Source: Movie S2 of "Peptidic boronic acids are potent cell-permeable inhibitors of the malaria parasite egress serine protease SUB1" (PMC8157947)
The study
The authors design peptidic boronic acids against SUB1, a serine protease of Plasmodium falciparum, and test what they do to the enzyme and to blood-stage parasites, including egress, the step at which merozoites leave the host red blood cell.

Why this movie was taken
It is a washout experiment. Purified mature schizonts in human red blood cells (B11-EXP2-mNeonGreen line) were treated with 10 µM compound 3j for about 2 h (the main text says 1 h), washed twice, put in warm drug-free medium and filmed at once. A companion movie shows schizonts after washout of C2, a reversible inhibitor of the parasite kinase PKG. Single panel: grey is DIC; green is EXP2-mNeonGreen, a fusion of a parasitophorous vacuole membrane protein. The printed clock runs from 00:00 to 29:05 (read as min:s). The legend gives 5 s intervals; the methods give 10 s for DIC and 2 min for fluorescence. Scale bar 10 µm.

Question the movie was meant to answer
What happens to the schizonts, their vacuole membrane and their host cells in the half hour after compound 3j is washed away?

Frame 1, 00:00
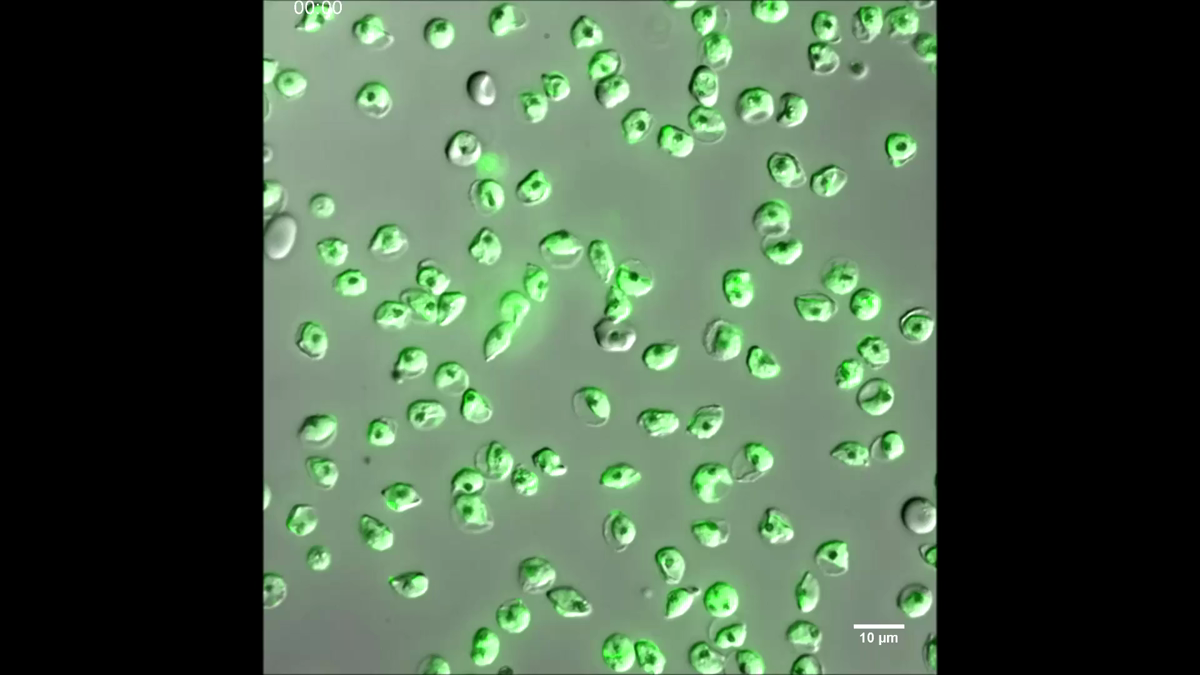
Each mature schizont is a set of nested compartments: merozoites packed around a residual body, enclosed by the parasitophorous vacuole membrane, inside what remains of the host red cell. EXP2-mNeonGreen marks the vacuole membrane, and most cells here carry it; the few unlabelled smooth cells are probably uninfected. The dark spot inside many vacuoles is haemozoin, the crystallised waste of haemoglobin digestion. Where the vacuole fills only part of the host, a pale unlabelled crescent of red cell cytoplasm remains beside it.

From other work, PKG activation normally makes merozoites discharge SUB1 into the vacuole lumen. SUB1 then cleaves substrates including SERA proteases and MSP1, the vacuole membrane breaks, and minutes later the red cell membrane ruptures and merozoites scatter. Compound 3j should engage SUB1's catalytic serine through a reversible covalent bond, so washout asks whether the protease recovers and egress resumes. Unlike a PKG block, this one could let earlier signalling run and hold parasites further along the pathway.

At time zero nearly all schizonts remain enclosed, with label confined to discrete bodies and no clear bursts of free merozoites. Many hosts are angular or tapered, others rounder. A few diffuse patches of EXP2 signal could be damaged or out-of-focus cells; one frame cannot say.

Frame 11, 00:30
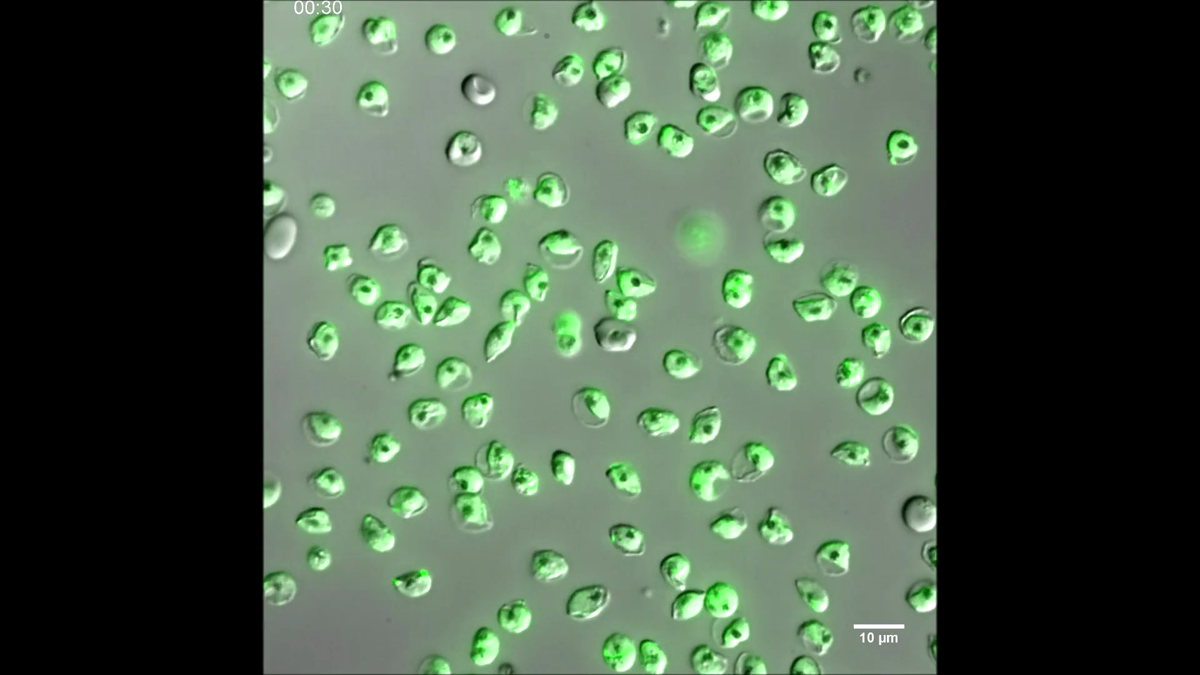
Thirty seconds after washout, no schizont visibly completes egress: EXP2 label still sits in discrete vacuoles inside their host cells, and no burst of merozoites appears. This says little yet about SUB1. The inhibitor must leave its catalytic serine before substrate cleavage can resume, and in other work vacuole breakdown and red cell rupture then play out over minutes.

What moves is the cells, settling and rolling after resuspension. Some hosts seem to change from round to tapered, or expose a wider crescent of cytoplasm, but they shift and turn as they do so. I would not read this as swelling or vacuole collapse.

The diffuse EXP2 patches left open earlier are mostly material sinking into focus: one condenses into two touching bodies, and a broad halo shrinks to a compact disc. Another sharpens into a small, ragged EXP2-positive cluster with no clear host outline, probably a remnant of a schizont that broke before filming began.

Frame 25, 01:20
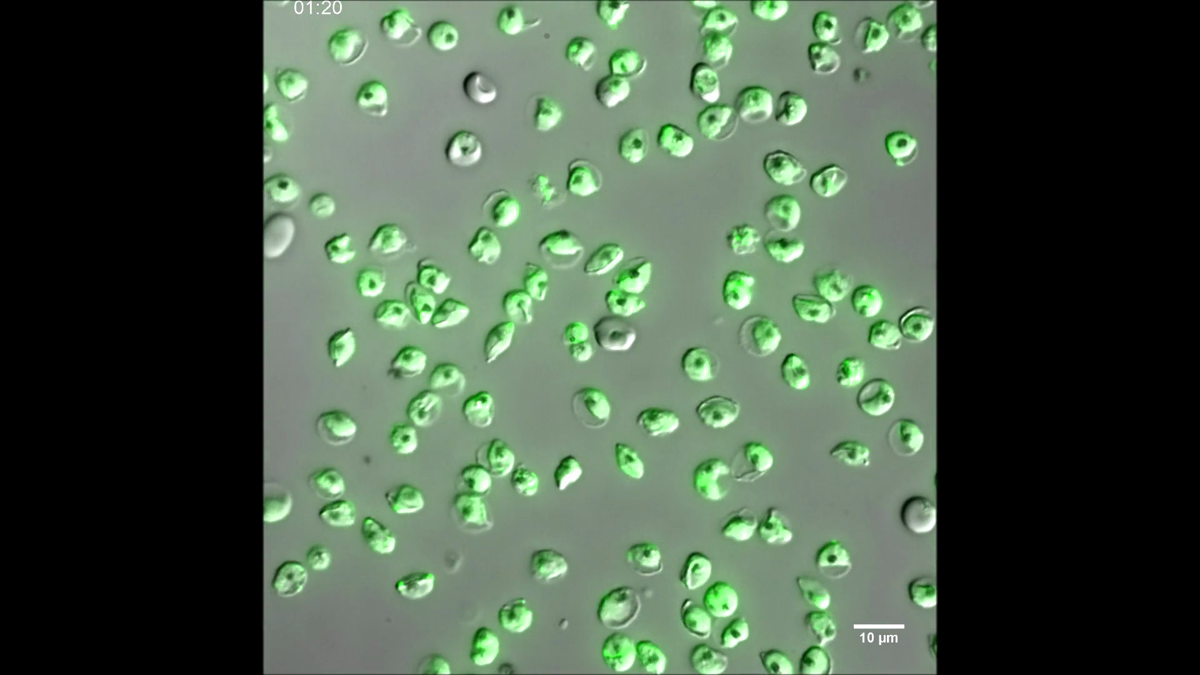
Egress still has not visibly restarted 80 seconds after washout: EXP2 remains on discrete vacuoles inside host cells, and no schizont that began in focus can be followed through rupture. Any SUB1 activity regained so far has not visibly broken down a vacuole.

The broad EXP2 halo settles into focus as a knobbly cluster of small bodies with patchy label and no smooth host outline, rather than an intact schizont. It is probably clumped merozoites with vacuole membrane remnants. Because it arrived already broken up, it does not date a rupture; breakage during treatment or washing is as plausible as escape from inhibition. The earlier ragged remnant now looks looser and fainter, perhaps coming apart or turning.

Several hosts now show a rounder outline and a clearer crescent of cytoplasm beside the vacuole. Red cells can round up before egress in other work, but these cells are rolling: one spindle-shaped cell becomes a broad oval, as turning face-on would produce. Rounding is therefore possible but unproven.

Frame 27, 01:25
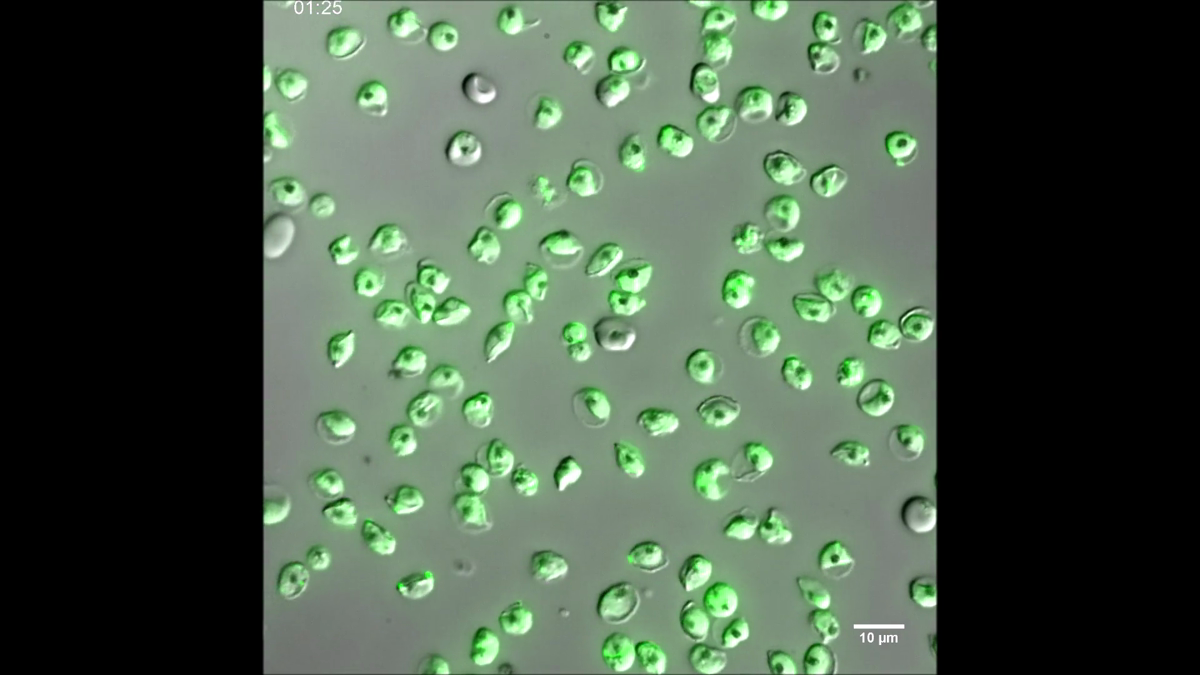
No schizont completes egress in these 5 seconds: EXP2 still marks discrete vacuoles inside their hosts, and the pale crescents of red cell cytoplasm persist beside them. So short an interval cannot tell us whether SUB1 is still blocked or is active again but has not yet cleaved enough substrate to open a vacuole.

A few hosts reorient while most stay put. One compact oval schizont becomes tapered and another swings into a broad lens, and their EXP2 label moves with them. Because hosts pass from rounder to tapered within seconds, and their vacuoles turn too, rolling of flattened, angular cells explains these shapes better than swelling. That further weakens host rounding as a sign of coming egress.

The knobbly cluster shifts slightly but stays together. If it is clumped merozoites, something probably still holds them, perhaps membrane remnants or incomplete separation. Freshly released merozoites usually scatter in normal egress.

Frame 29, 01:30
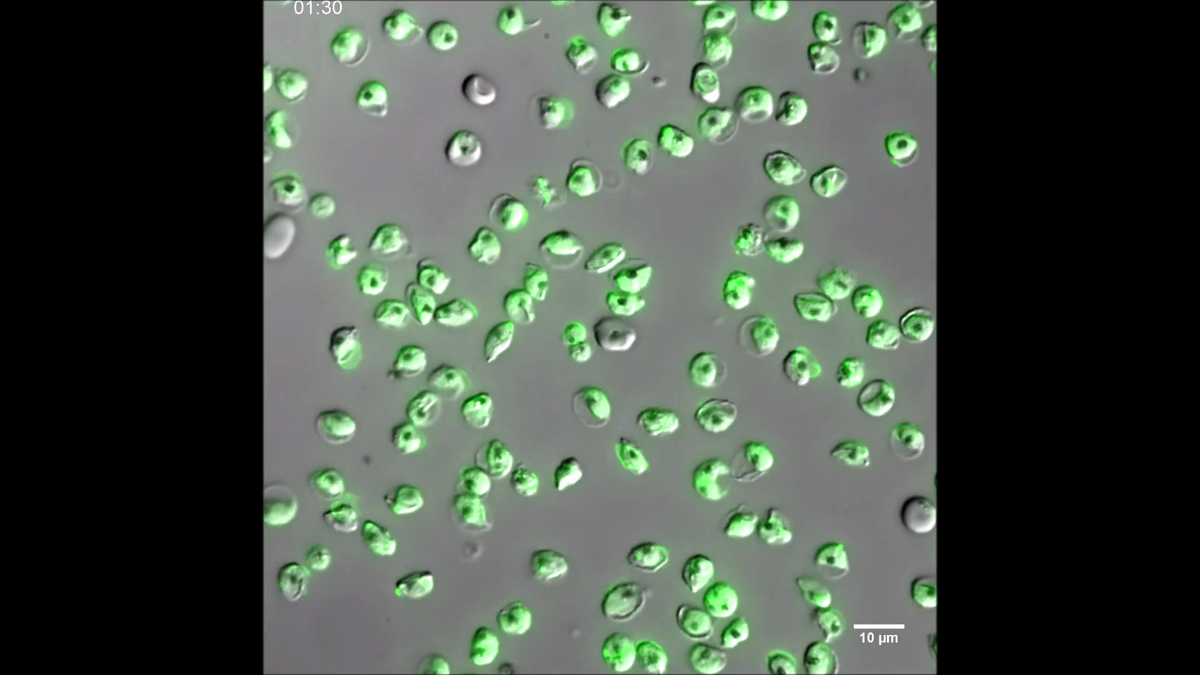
The schizonts still hold their merozoites, and none visibly ruptures in these five seconds. SUB1 recovery, if it has begun, has not yet opened a vacuole that can be followed.

In several cells EXP2 now seems to bulge beyond the host, most clearly in a tapered schizont that has turned broader and in two others whose label forms a smooth lobe to one side. This is probably not vacuole membrane escaping: these hosts show no breach, and a membrane protein released by rupture should stay on fragments. The displaced label belongs to cells that are drifting, while stationary vacuoles keep label and host aligned. EXP2 has been following its moving hosts image by image until now, so the likeliest cause is a brief break in recording, with the EXP2 image taken after the cells had moved on and the DIC image before. The field-wide drop in background at the same moment is likewise an imaging change, not EXP2 loss.

The knobbly cluster looks more clearly granular, which fits clumped merozoites, but it does not disperse.

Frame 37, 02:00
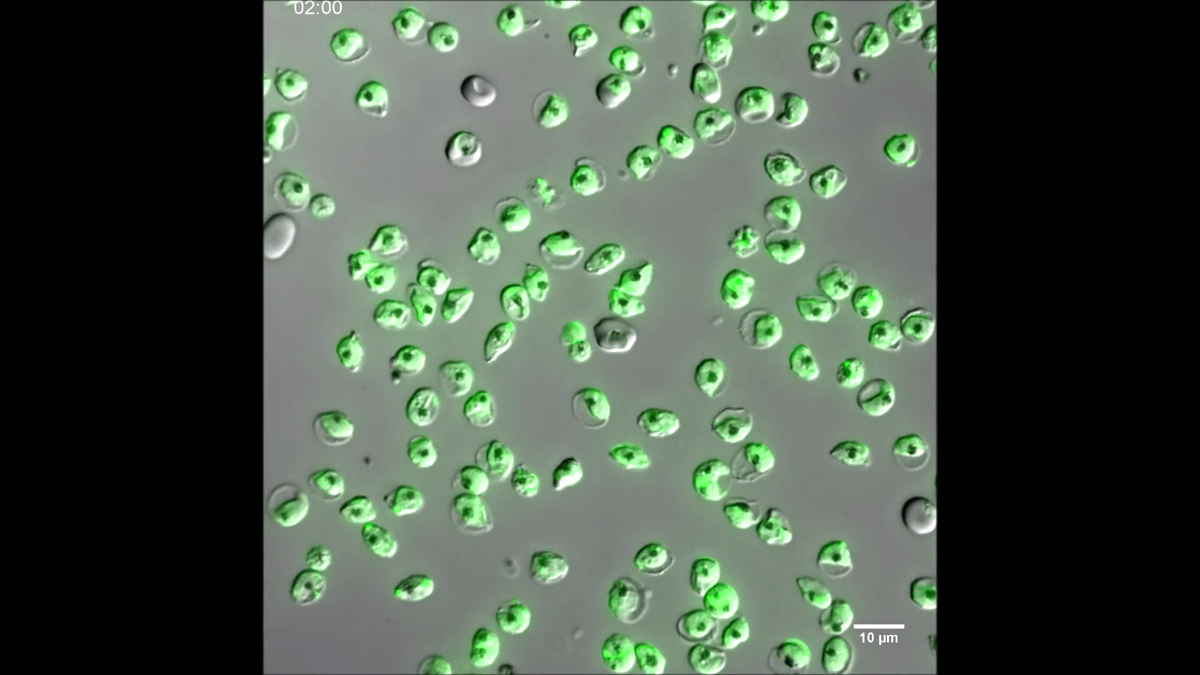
Two minutes after washout, the schizonts still hold their merozoites inside vacuole and host, and I can follow none through rupture. EXP2 stays on compact bodies, with pale host cytoplasm beside many of them. SUB1 may still be occupied by 3j, or active again without having cleaved enough substrate. The wait alone cannot separate these, because in other work the earliest egress after a PKG block is lifted with C2 washout also takes about 7.5 minutes (PMC5500368).

The lobes of EXP2 that seemed to protrude at 01:30 sit back within their hosts in the next image, so they were an imaging mismatch, not escaping membrane. Label again turns with its host through successive images, most clearly as one spindle-shaped schizont pivots and broadens, which supports rolling of flattened cells.

Several hosts expose wider crescents, probably by settling face-on, though slight swelling remains possible. The knobbly cluster changes outline, probably by turning or shifting focus, but its members still do not scatter.

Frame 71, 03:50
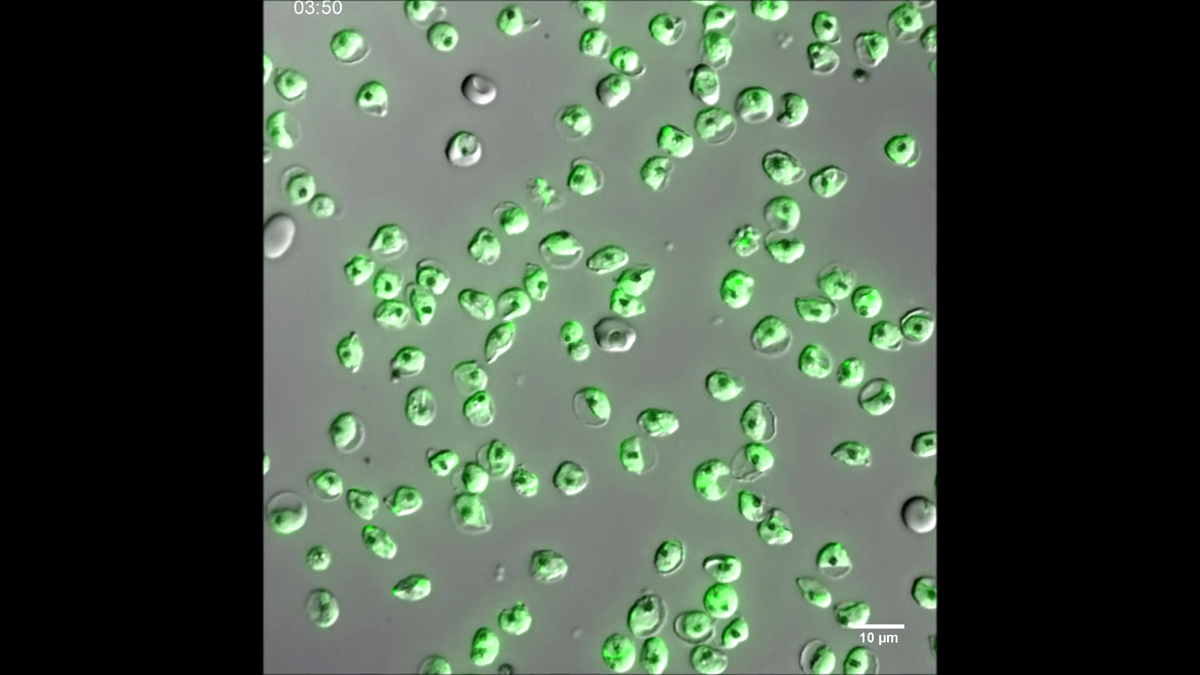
Nearly four minutes after washout, the schizonts still keep their compartments separate, and I can follow none through rupture. In cells that barely move, EXP2-labelled vacuoles keep the same boundary against the pale host cytoplasm. A crumpled host stays crumpled, and one half-filled host keeps the same straight-edged vacuole. If SUB1 is recovering, its cleavage has not yet produced a visible vacuole break or host swelling.

The largest shape changes occur in cells that are moving. One spindle-shaped schizont becomes a pale disc with its vacuole to one side between about 02:35 and 02:55, then stays that way. The disc is about as wide as the spindle was long, as expected if a flattened cell tips face-on. Its vacuole now stands clear of much of the host, but that space was probably hidden edge-on, not newly made. Another angular schizont also turns into a rounder outline.

The knobbly cluster and ragged remnant neither scatter nor grow, so they show no renewed egress.

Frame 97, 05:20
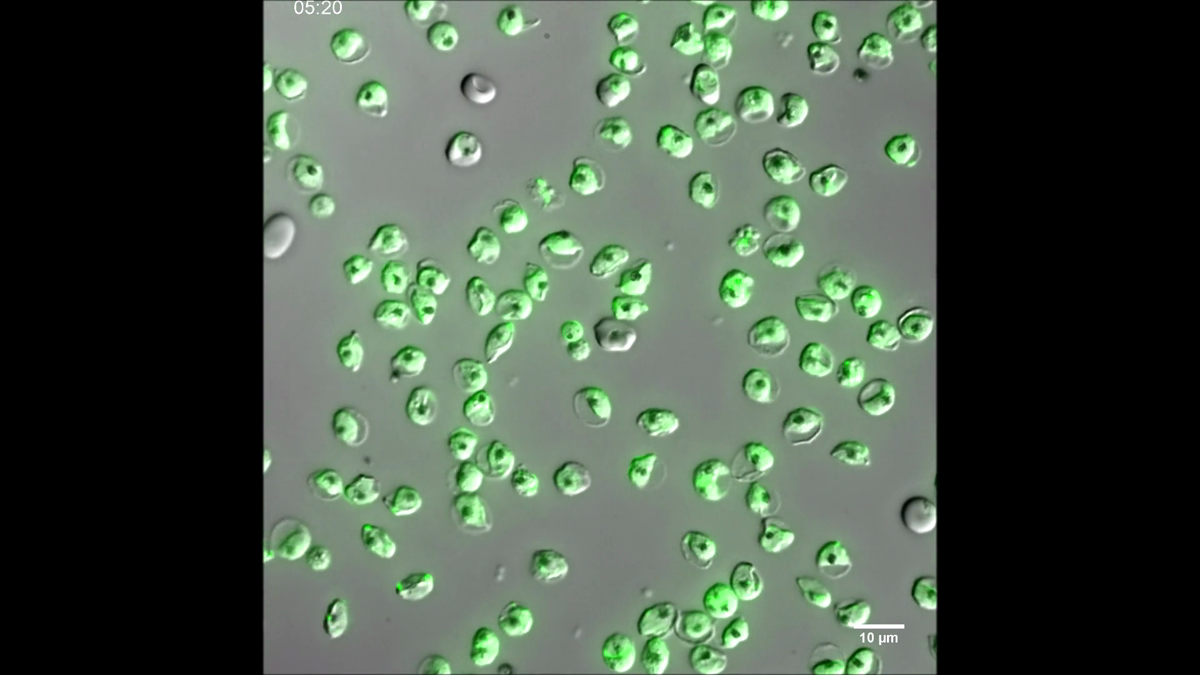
The schizonts keep both enclosing membranes intact more than five minutes after washout, and I can follow none through rupture. In cells that stay put, the EXP2-labelled vacuole holds its boundary against the host cytoplasm: one half-filled host keeps its straight interface, and another keeps its wrinkled, largely empty-looking compartment. Any SUB1 freed from 3j has not yet caused visible vacuole breakdown.

The moving hosts now give better evidence for rolling. One broad oval schizont narrows to a spindle by about 05:05, the reverse of the earlier spindle-to-disc change. A flattened cell turning edge-on would do this; progressive swelling would not. Other drifting schizonts gain and lose a visible crescent as they turn, so crescent width is a poor measure of egress.

The knobbly cluster stays together without dispersing. The silence so far does not yet separate a block from a normal delay: in the companion C2 movie, schizonts released from a PKG block also show no clear fresh rupture at this point.

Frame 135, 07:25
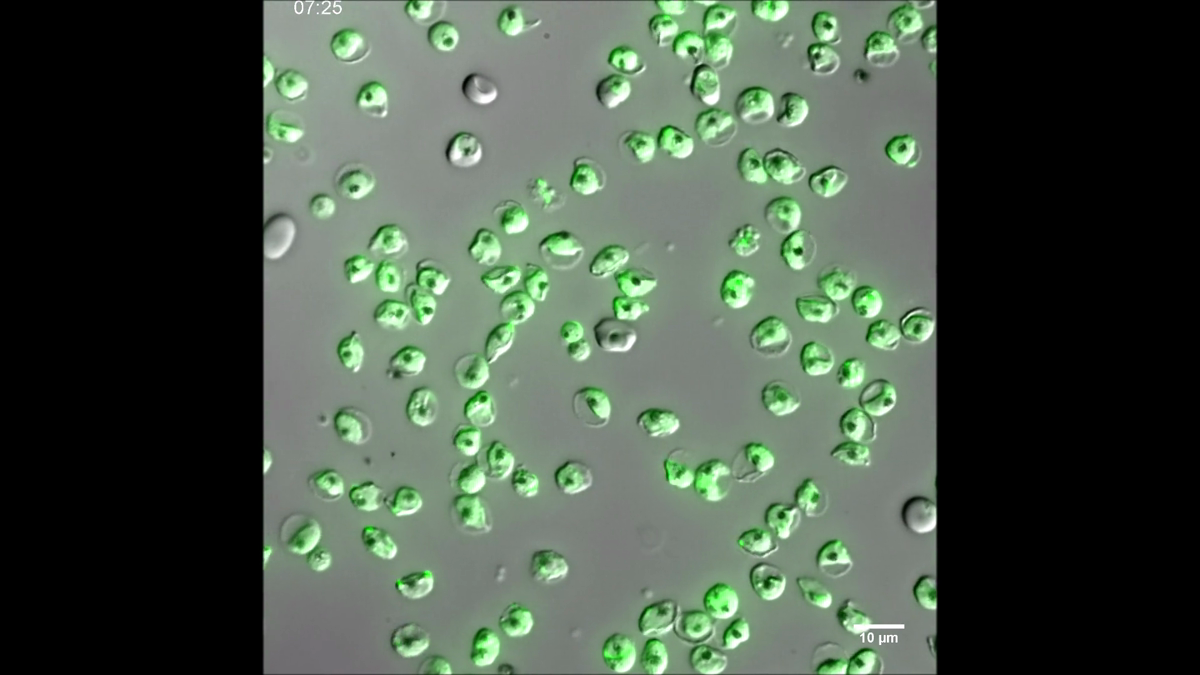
The schizonts still hold their merozoites behind both membranes seven and a half minutes after washout, and I can follow none through rupture. The most suspicious change proves reversible: one drifting schizont's angular vacuole seems to spread into a broad, softer body inside a pale disc around 06:00, then returns to a compact, angular body by about 07:05. A vacuole broken open by SUB1 cleavage would not be expected to recover its shape, so this cell was probably turning face-on and back. Near the field edge, a spindle-shaped schizont likewise broadens into a disc while drifting.

Schizonts that stay put keep the same boundaries, including the straight-edged vacuole and the wrinkled host. The drifters often stop against neighbours, probably through chance contact or surface stickiness; contact triggers no egress here. The knobbly cluster and ragged remnant are unchanged.

The 3j schizonts are now falling behind. In the companion C2 movie the first schizonts burst into clusters of merozoites at about 06:30, so normal egress after a washout would already be starting. The gap is still short, but it begins to favour continued SUB1 inhibition over simple delay.

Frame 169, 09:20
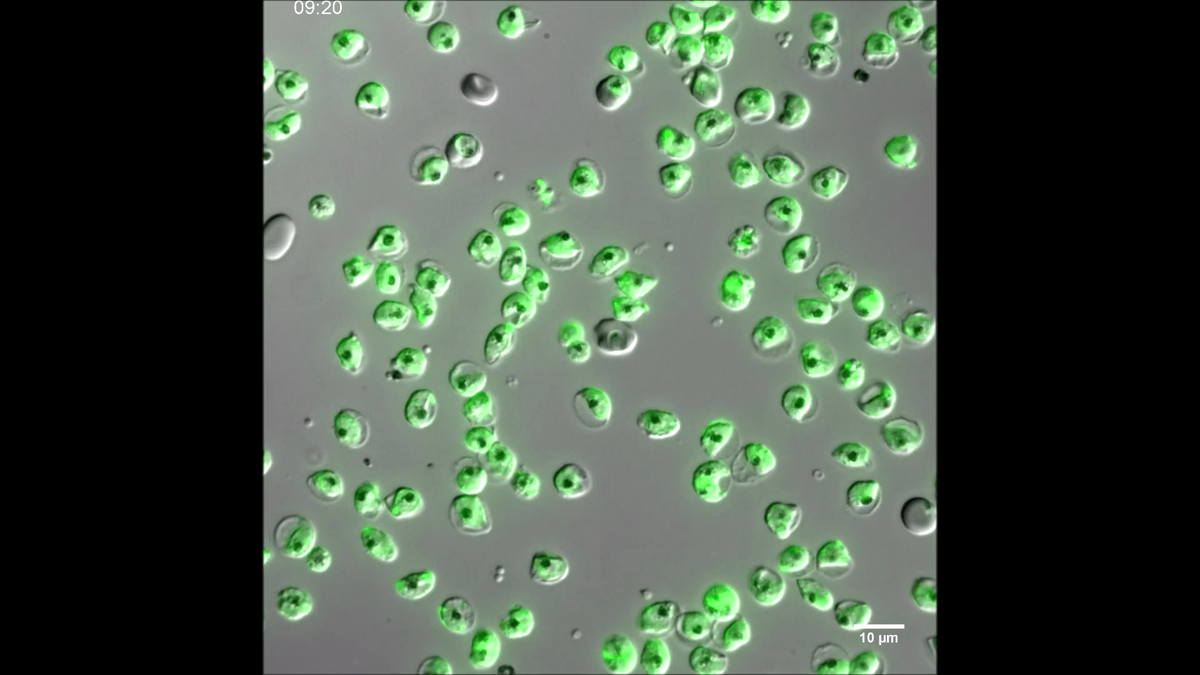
The schizonts remain arrested before egress more than nine minutes after washout: I can follow none through rupture, and those that stay put keep vacuole and host membranes separate, including the straight-edged vacuoles. If SUB1 is shedding 3j, it has still not cut enough substrate to open a vacuole visibly.

Small bodies about 1 to 2 µm across, the size of merozoites, now stand out singly or in small groups. At least two groups lay faintly in the same places at 07:25, and focus sharpened around 08:40, so they are probably merozoites or debris already loose rather than fresh release. The same focal shift probably explains the clearer haemozoin and brighter EXP2 patches.

One drifting schizont deserves watching. After leaving its neighbours, it broadens by 09:20 into a pale disc with spread EXP2 signal and a wrinkled edge. It may simply be turning face-on, as others did, but vacuole loosening remains possible unless its compact shape returns. The knobbly cluster still does not scatter.

